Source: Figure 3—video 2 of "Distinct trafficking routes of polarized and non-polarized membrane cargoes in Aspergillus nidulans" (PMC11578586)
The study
The authors switch on the synthesis of chosen plasma membrane proteins in living A. nidulans germlings and young hyphae and follow the newly made proteins inside the cell, comparing a purine transporter, UapA, with a protein of the growing tip, SynA.

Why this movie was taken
It is one of a set of four in which a newly made cargo is filmed together with a marker of a Golgi compartment. Here UapA-GFP, under the alcA promoter, was repressed overnight on glucose and then derepressed on fructose for 3 h; no inhibitor is mentioned. GFP (shown green) reports UapA; mRFP-PH-OSBP (shown magenta) marks the late Golgi/trans-Golgi network. The colour assignment is inferred from the tags. Single merged panel; spinning-disc confocal, each frame a maximal intensity projection of a deconvolved z-stack. The printed clock runs from 0 to 6 min 29 s; about 34 distinct frames suggest roughly 12 s between them (not stated for this movie). Scale bar 5 µm.

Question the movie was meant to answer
Where are newly made UapA and the late-Golgi marker in the cell over time, and do their signals overlap or not?

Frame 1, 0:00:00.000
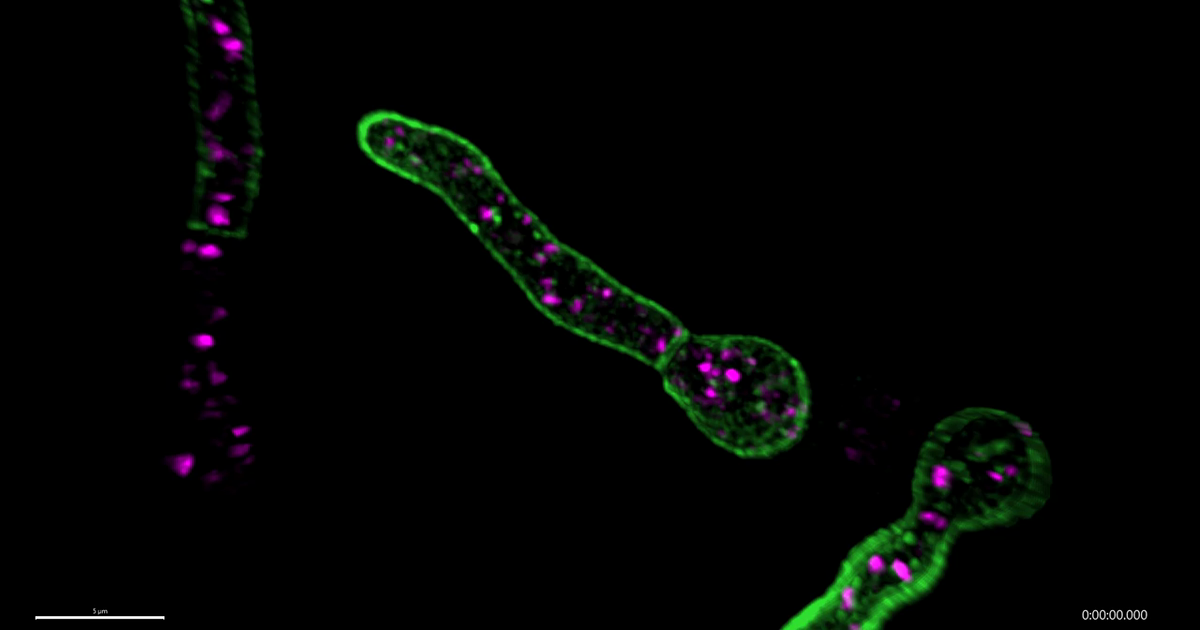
These are young cells of *A. nidulans*: swollen conidia that have put out germ tubes, plus part of a hypha divided by a septum. UapA, a purine transporter with many membrane-spanning segments, is made at the endoplasmic reticulum (ER) and works in the plasma membrane. In the classical route, cargo leaves the ER, matures through the Golgi and departs from the late Golgi in secretory vesicles; fungal Golgi cisternae are scattered rather than stacked. The experiment asks whether new UapA enters the late-Golgi compartments marked by PH-OSBP.

After 3 h of derepression, much UapA has already reached the surface. It lines the central germling's conidium and germ tube, is strongest around the apex, and also marks the septum at the neck. Fainter UapA forms a mesh and small spots inside, probably ER and transport intermediates, though endosomes are possible. Late-Golgi bodies are dispersed through the cytoplasm, and most are distinct from UapA spots, some lying side by side. A few pale spots near the tip may overlap, but a projection can superimpose structures at different depths.

In the septate hypha, UapA outlines one compartment and stops at the septum, while the next shows Golgi bodies without detectable UapA. The two compartments probably differ in expression.

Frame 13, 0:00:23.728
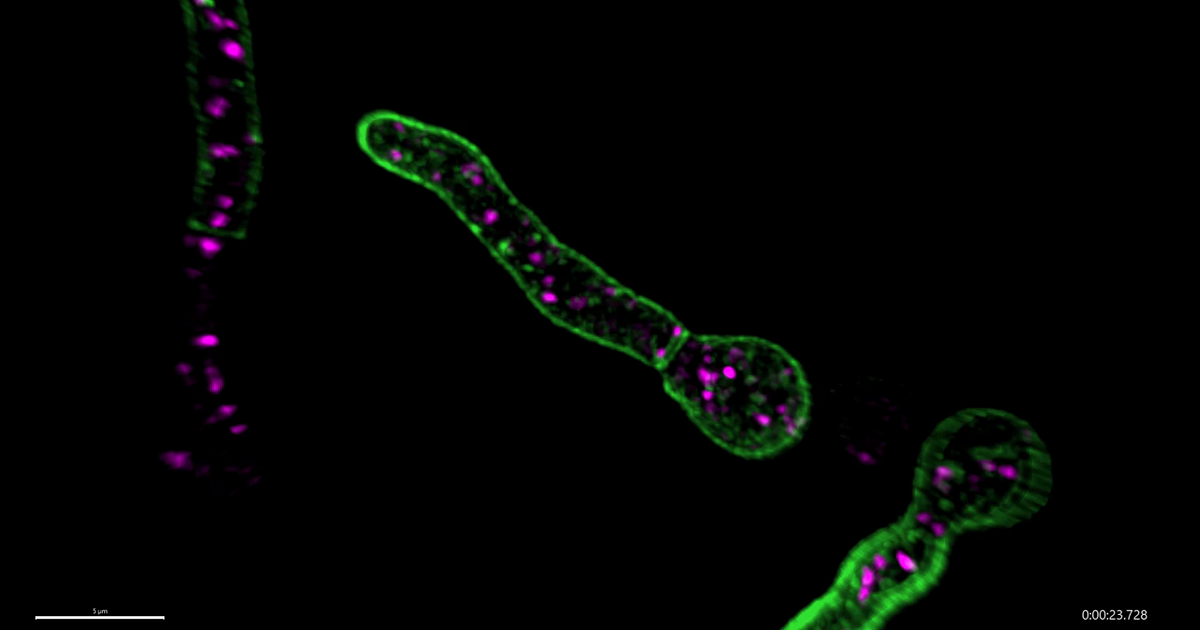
UapA and the late Golgi stay largely separate over these 24 s, while both internal populations rearrange. Midway along the central germ tube, a UapA spot touching a late-Golgi body is still beside it at about 12 s. By 24 s the Golgi body remains near the same place without an obvious UapA partner, so this looks like a brief encounter rather than cargo filling the cisterna. A bright UapA spot now lies closer to the conidium, but at this sampling it cannot be identified as the same one.

Most Golgi bodies shift only slightly, and some brighten or fade, through movement or possibly gain and loss of PH-OSBP as cisternae mature. The pale spots near the tip have not persisted, which weakens the case for overlap there; a paler Golgi body in the neighbouring conidium remains ambiguous in projection. Surface and septal UapA is essentially unchanged, as expected of a large, already delivered pool.

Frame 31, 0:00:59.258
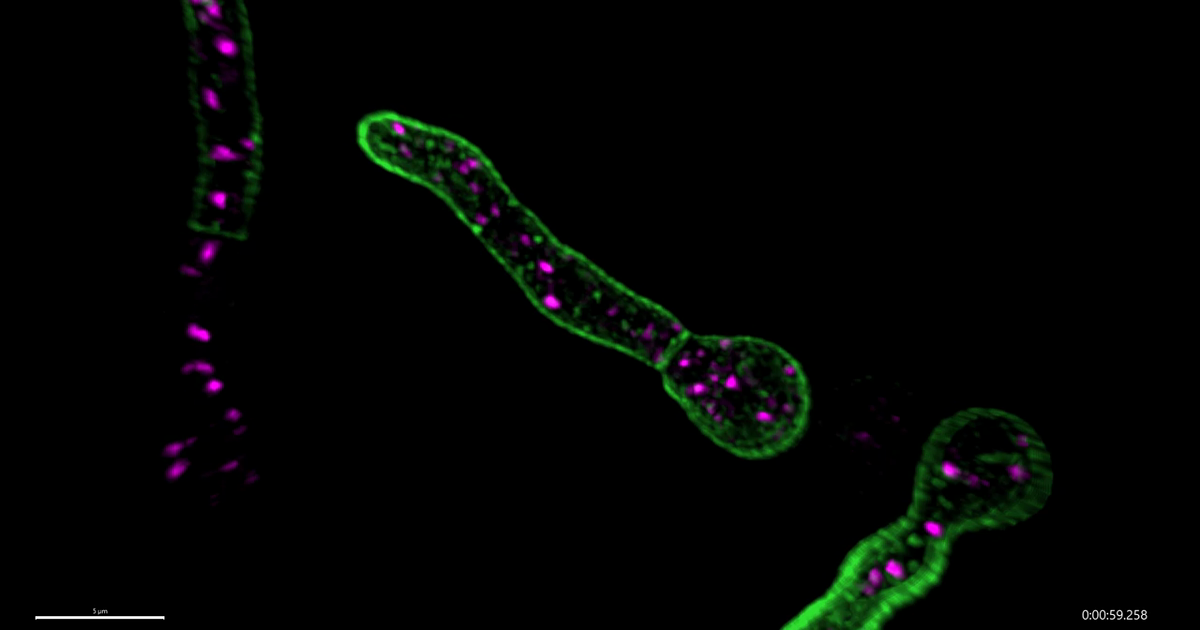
Over these 35 s the late Golgi keeps remodelling, while UapA remains mostly in separate spots and at the surface. Behind the germling apex, one Golgi body brightens as its neighbour fades. Because the projection combines all imaged depths, this probably reflects PH-OSBP gain and loss as cisternae mature more than vertical movement. Just above the hyphal septum, two Golgi bodies give way to one, by fusion or loss of one. Golgi bodies also rearrange in the compartment lacking detectable UapA, so this turnover does not depend on UapA cargo.

One subapical Golgi cluster has a pale edge of UapA signal for about 24 s, which is much reduced by 59 s. That contact lasts longer than the earlier brief encounter, so limited passage or close apposition both remain possible.

The germ tube also shows a first hint of a cross-wall. About 6 µm behind the apex, a bright UapA patch on the lower flank stays within 0.1 µm of its place, a smaller UapA point sits on the upper flank opposite, and from 0:35 a very faint line of UapA joins the two. This could be membrane of an early septum, but at this strength aligned ER would look the same.

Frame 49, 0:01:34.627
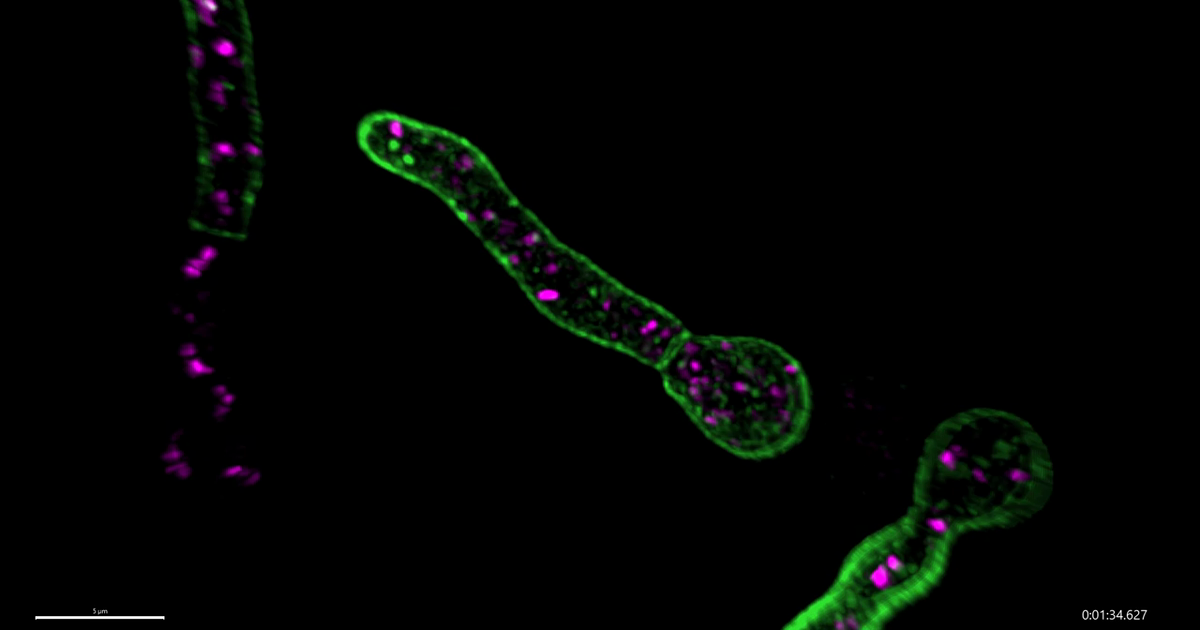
The germling gathers UapA into two compact bodies just behind its apex. A diffuse, elongated UapA patch lies there at 1:11, two spots emerge by 1:22, and both are sharp and bright at 1:34. The nearby late-Golgi body persists throughout without taking on obvious UapA signal, so these bodies are not PH-OSBP-rich cisternae. They may be early secretory compartments or carrier clusters, or endosomes holding UapA retrieved from the surface; the movie alone cannot distinguish these.

Late-Golgi turnover continues. The bright body in the UapA-negative hyphal compartment, some distance from the septum, largely disappears between 1:11 and 1:22, and several in the central conidium dim, consistent with maturation. A pale spot midway along the germ tube and another in the upper hypha leave limited overlap possible.

The bright lower-flank patch keeps its place until 1:22, but by 1:34 the bright patch lies 0.8 µm nearer the tip, so it moved or was replaced. The upper-flank point and the faint line of UapA across the tube stay where they were, so they do not depend on that patch, and a persistent structure at this site becomes more likely than a chance alignment.

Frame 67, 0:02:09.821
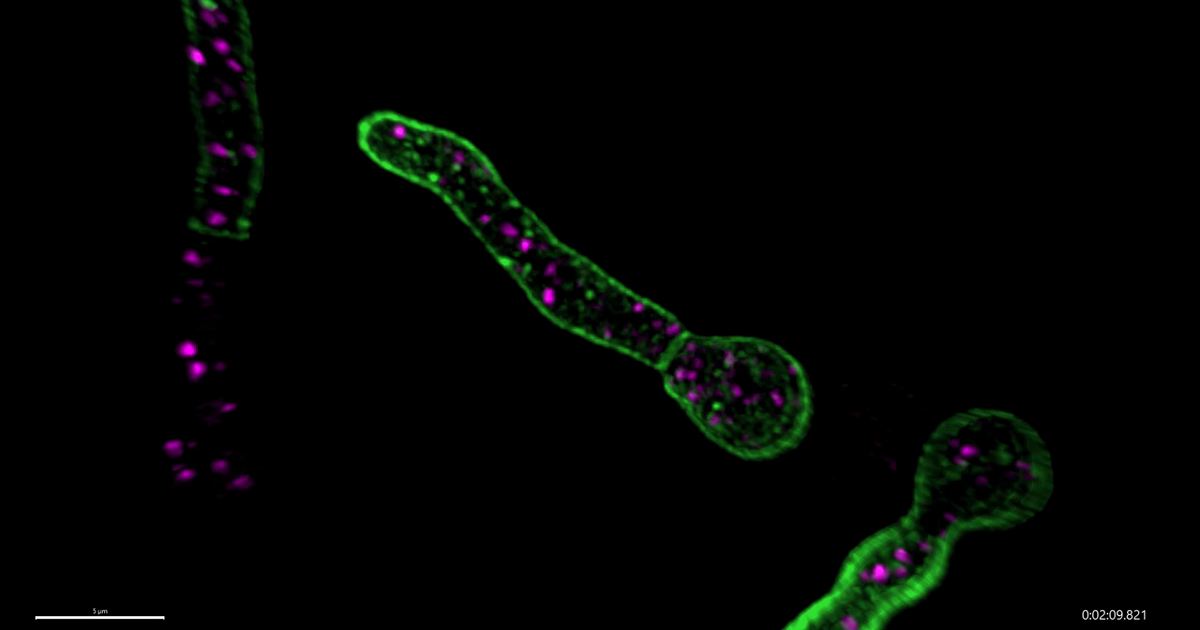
The two apical UapA bodies disperse without visibly filling the late Golgi. They persist at 1:46; by 1:58 one abuts the neighbouring late-Golgi body while the other has dimmed. By 2:09 only small, faint UapA spots remain there, yet the Golgi body keeps its PH-OSBP and gains no obvious UapA. These bodies were therefore transient, lasting under a minute, and probably broke into smaller carriers or moved away; delivery to the membrane is possible but not seen. Farther back, another UapA spot appears by the lower flank at 1:46 and stays.

A UapA patch midway along that flank holds its place while the one nearer the tip fades, so my moving-patch reading may have mixed separate patches; some seem stable.

Late-Golgi turnover continues. In the hyphal compartment without detectable UapA, the cluster beside the septum separates and dims as a body farther away brightens. In the neighbouring germling, the bright body at the conidial neck fades by 1:58. Pale spots in the central conidium keep limited overlap possible.

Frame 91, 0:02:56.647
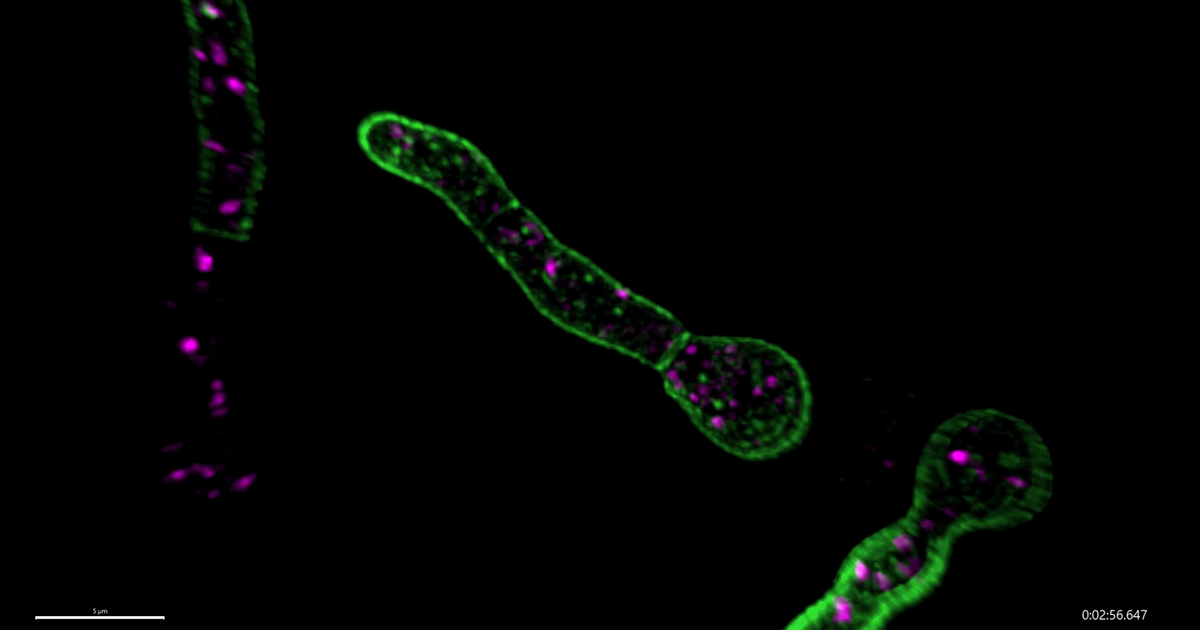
The germ tube is probably dividing into compartments. The line of UapA about 6 µm behind the apex, so far very faint, becomes clear between 2:21 and 2:56: the upper-flank point brightens at 2:21, and from 2:33 a continuous thin line spans nearly all of the tube at the same place as before. In *A. nidulans*, myosin II strings coalesce into a ring that constricts at the forming septum [PMC3281053], and plasma membrane is drawn in behind such a ring; UapA may be carried in with it or delivered there. In a projection, a ring that is still open also appears as a full line with bright ends, so this does not mean closure. Chance alignment of ER is now a weak alternative.

Near the apex, two UapA bodies reappear beside the late-Golgi body by 2:44, so this clustering recurs. By 2:56 both signals have dimmed into small, partly pale spots, making brief overlap possible here. Another pale spot, midway along the tube at 2:33, is gone by 2:44.

Both lower-flank UapA patches fade by about 2:33, so I was wrong to call some of them stable; they last a minute or more.

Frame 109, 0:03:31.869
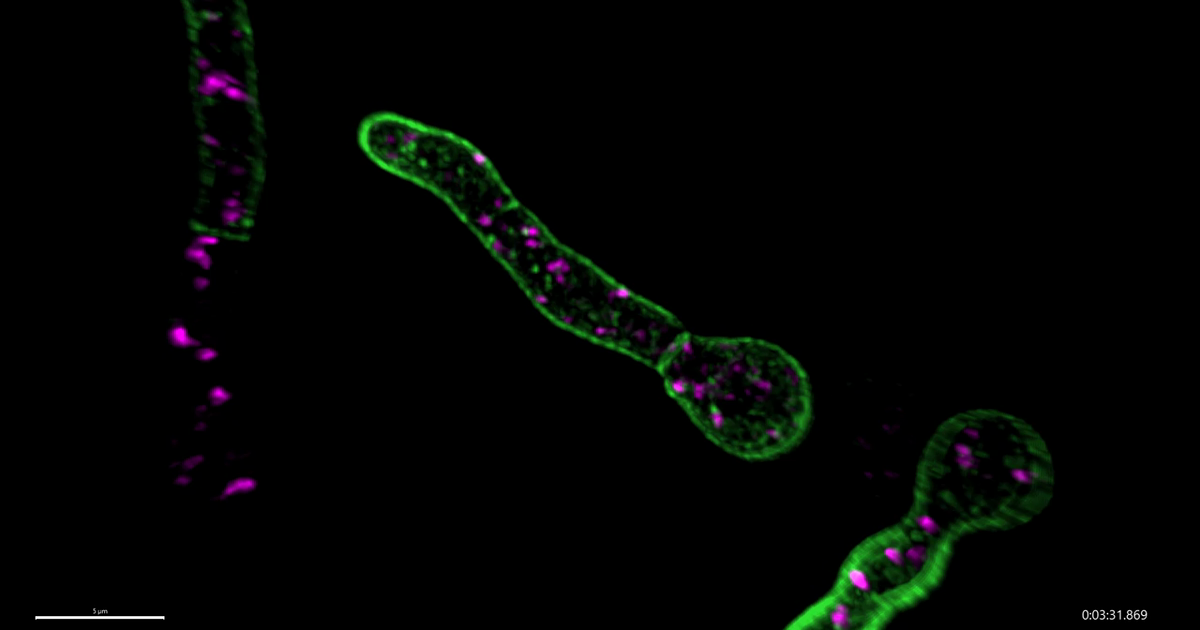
The late Golgi keeps turning over while UapA stays mostly in separate spots, but contacts between the two become more frequent. Midway along the germ tube, just behind the transverse UapA line, a UapA spot sits 0.2-0.3 µm from a bright late-Golgi body from 3:08 to 3:31, with a pale strip where they meet. Nearer the apex, a Golgi body at the upper flank is pale from 3:08 and bright by 3:31, but it lies against UapA-rich plasma membrane, so superposition could explain it. UapA spots also brighten beside Golgi bodies near the apex at 3:20, then dim. Above the hyphal septum, a UapA spot stays beside a Golgi body from 3:08 to 3:31 without filling it.

In the hyphal compartment lacking detectable UapA, several Golgi bodies gather against the septum and another brightens farther away. In the neighbouring germling, the bright conidial body dims as one at the neck brightens, consistent with PH-OSBP loss and gain during maturation.

The transverse UapA line weakens at 3:08 to 3:20, mainly on the lower side, and is clear again across most of the tube at 3:31. It stays at the same site, which favours a forming septum over transient ER.

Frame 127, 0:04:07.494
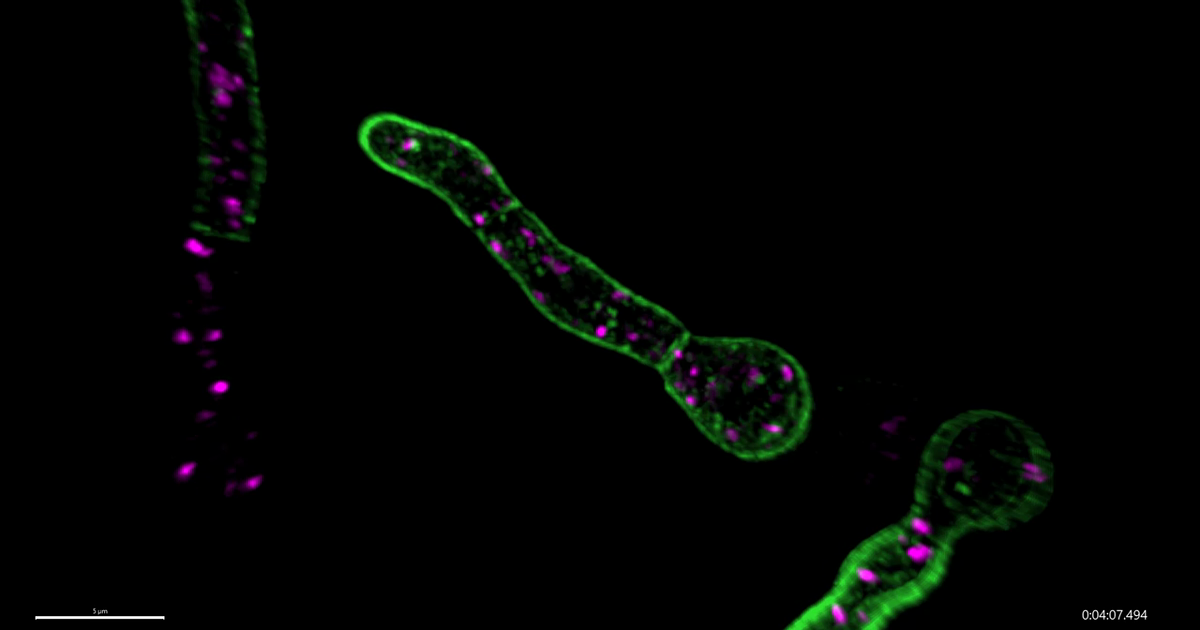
UapA and the late Golgi make a bright, close contact just behind the germling apex. A UapA body overlaps the edge of a faint Golgi body there by 3:43. By 3:55 the Golgi body has brightened, and the pair remains joined at 4:07, with PH-OSBP mainly on the tip side, UapA on the other and a pale strip between. The two peaks stay about 0.3 µm apart, so this polarity fits two apposed compartments better than cargo filling one cisterna, although partial overlap or transfer is possible and the projection could exaggerate it.

Other contacts last as long or longer. The pair midway along the tube, joined since 3:08, is still pale at 3:55 and has separated by 4:07, about 50 s in all. The pale Golgi body at the upper flank dims but keeps its place beside the plasma membrane.

In the hyphal compartment lacking detectable UapA, the Golgi cluster beside the septum spreads into a short row, then leaves one bright body with dimmer neighbours, consistent with continuing maturation and movement. The UapA line persists and at 4:07 again crosses nearly the whole tube, strongest toward the upper flank, which supports septation without showing closure.

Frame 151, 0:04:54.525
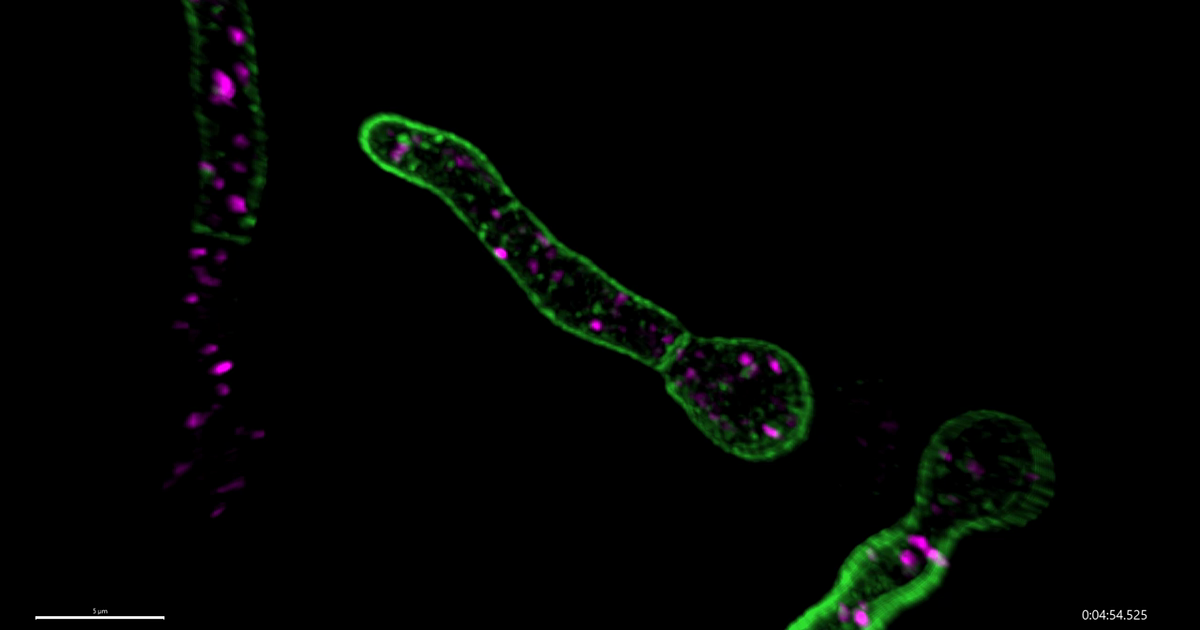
The apical pair gives the strongest overlap so far, then comes apart. By 4:19 the UapA and PH-OSBP signals merge into one nearly white spot, their peaks within 0.1 µm. UapA dominates by 4:30 to 4:42 as PH-OSBP dims, and by 4:54 UapA has weakened while late-Golgi bodies brighten slightly closer to the tip. My reading of two merely apposed compartments is therefore less secure: passage of UapA through a late-Golgi membrane within about half a minute is possible, though stacked depths could also merge the signals. A UapA spot also meets the Golgi body at the lower flank at 4:19 to 4:30, but it soon shrinks to a pale edge while that body persists.

In the hyphal compartment lacking detectable UapA, two Golgi bodies are briefly bridged at 4:19, possibly by a tubule. The elongated body at the septum splits by 4:42 and dims. Farther away, one body brightens as its neighbour fades, consistent with staggered cisternal maturation.

The transverse UapA line spans the tube from 4:19 to 4:42 at its unchanged site, still much fainter than the finished septum at the neck, as expected if the new cross-wall holds less UapA membrane.

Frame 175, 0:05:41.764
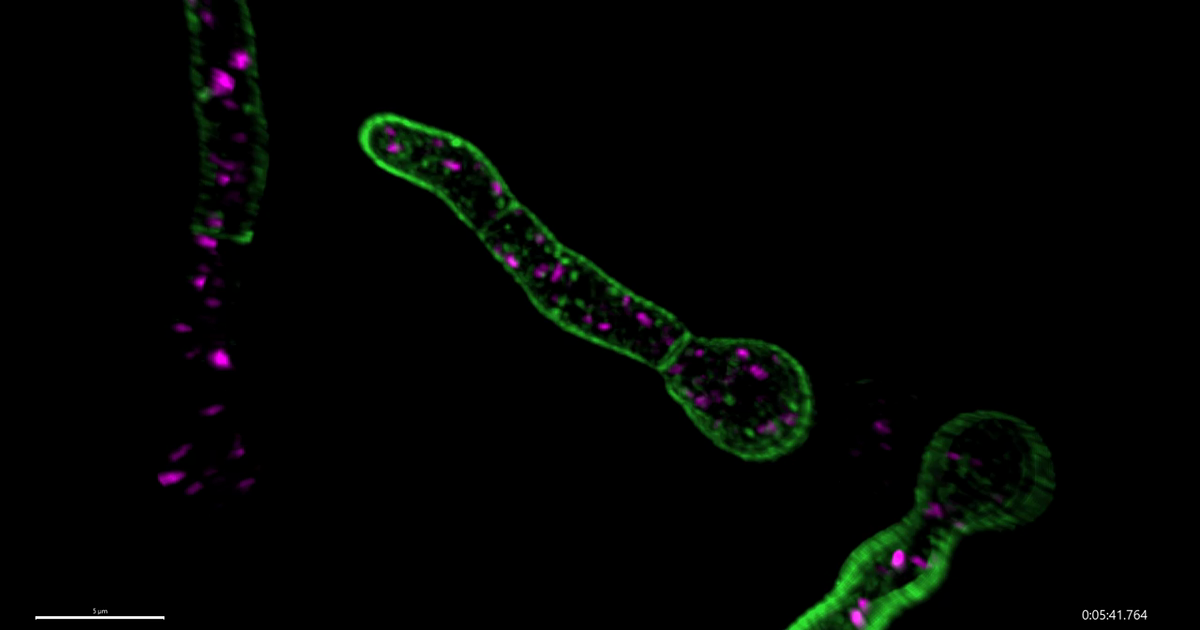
The germ tube goes on building a transverse UapA line about 6 µm behind the apex. The line stays in place throughout: it is patchy at 5:06, continuous at 5:18, and at 5:41 again nearly spans the tube, strongest from the upper flank. Persistence at one place for minutes, with slow gain of UapA, fits septation better than the chance ER alignment I kept open, although closure is not shown.

Near the apex, UapA again meets a late-Golgi body without staying. An elongated UapA structure lies beside it at 5:18, a spot adjoins a pale Golgi body at 5:29, and by 5:41 UapA has faded while PH-OSBP remains. This repeats the earlier separation, so brief transfer or superposition remains possible, but lasting accumulation does not. A UapA patch at the upper flank persists throughout, shifting about 0.6 µm away from the tip.

Late-Golgi turnover continues: a body brightens against the hyphal septum by 5:06, and the pale body at the neighbouring germling's flank fades by 5:41.

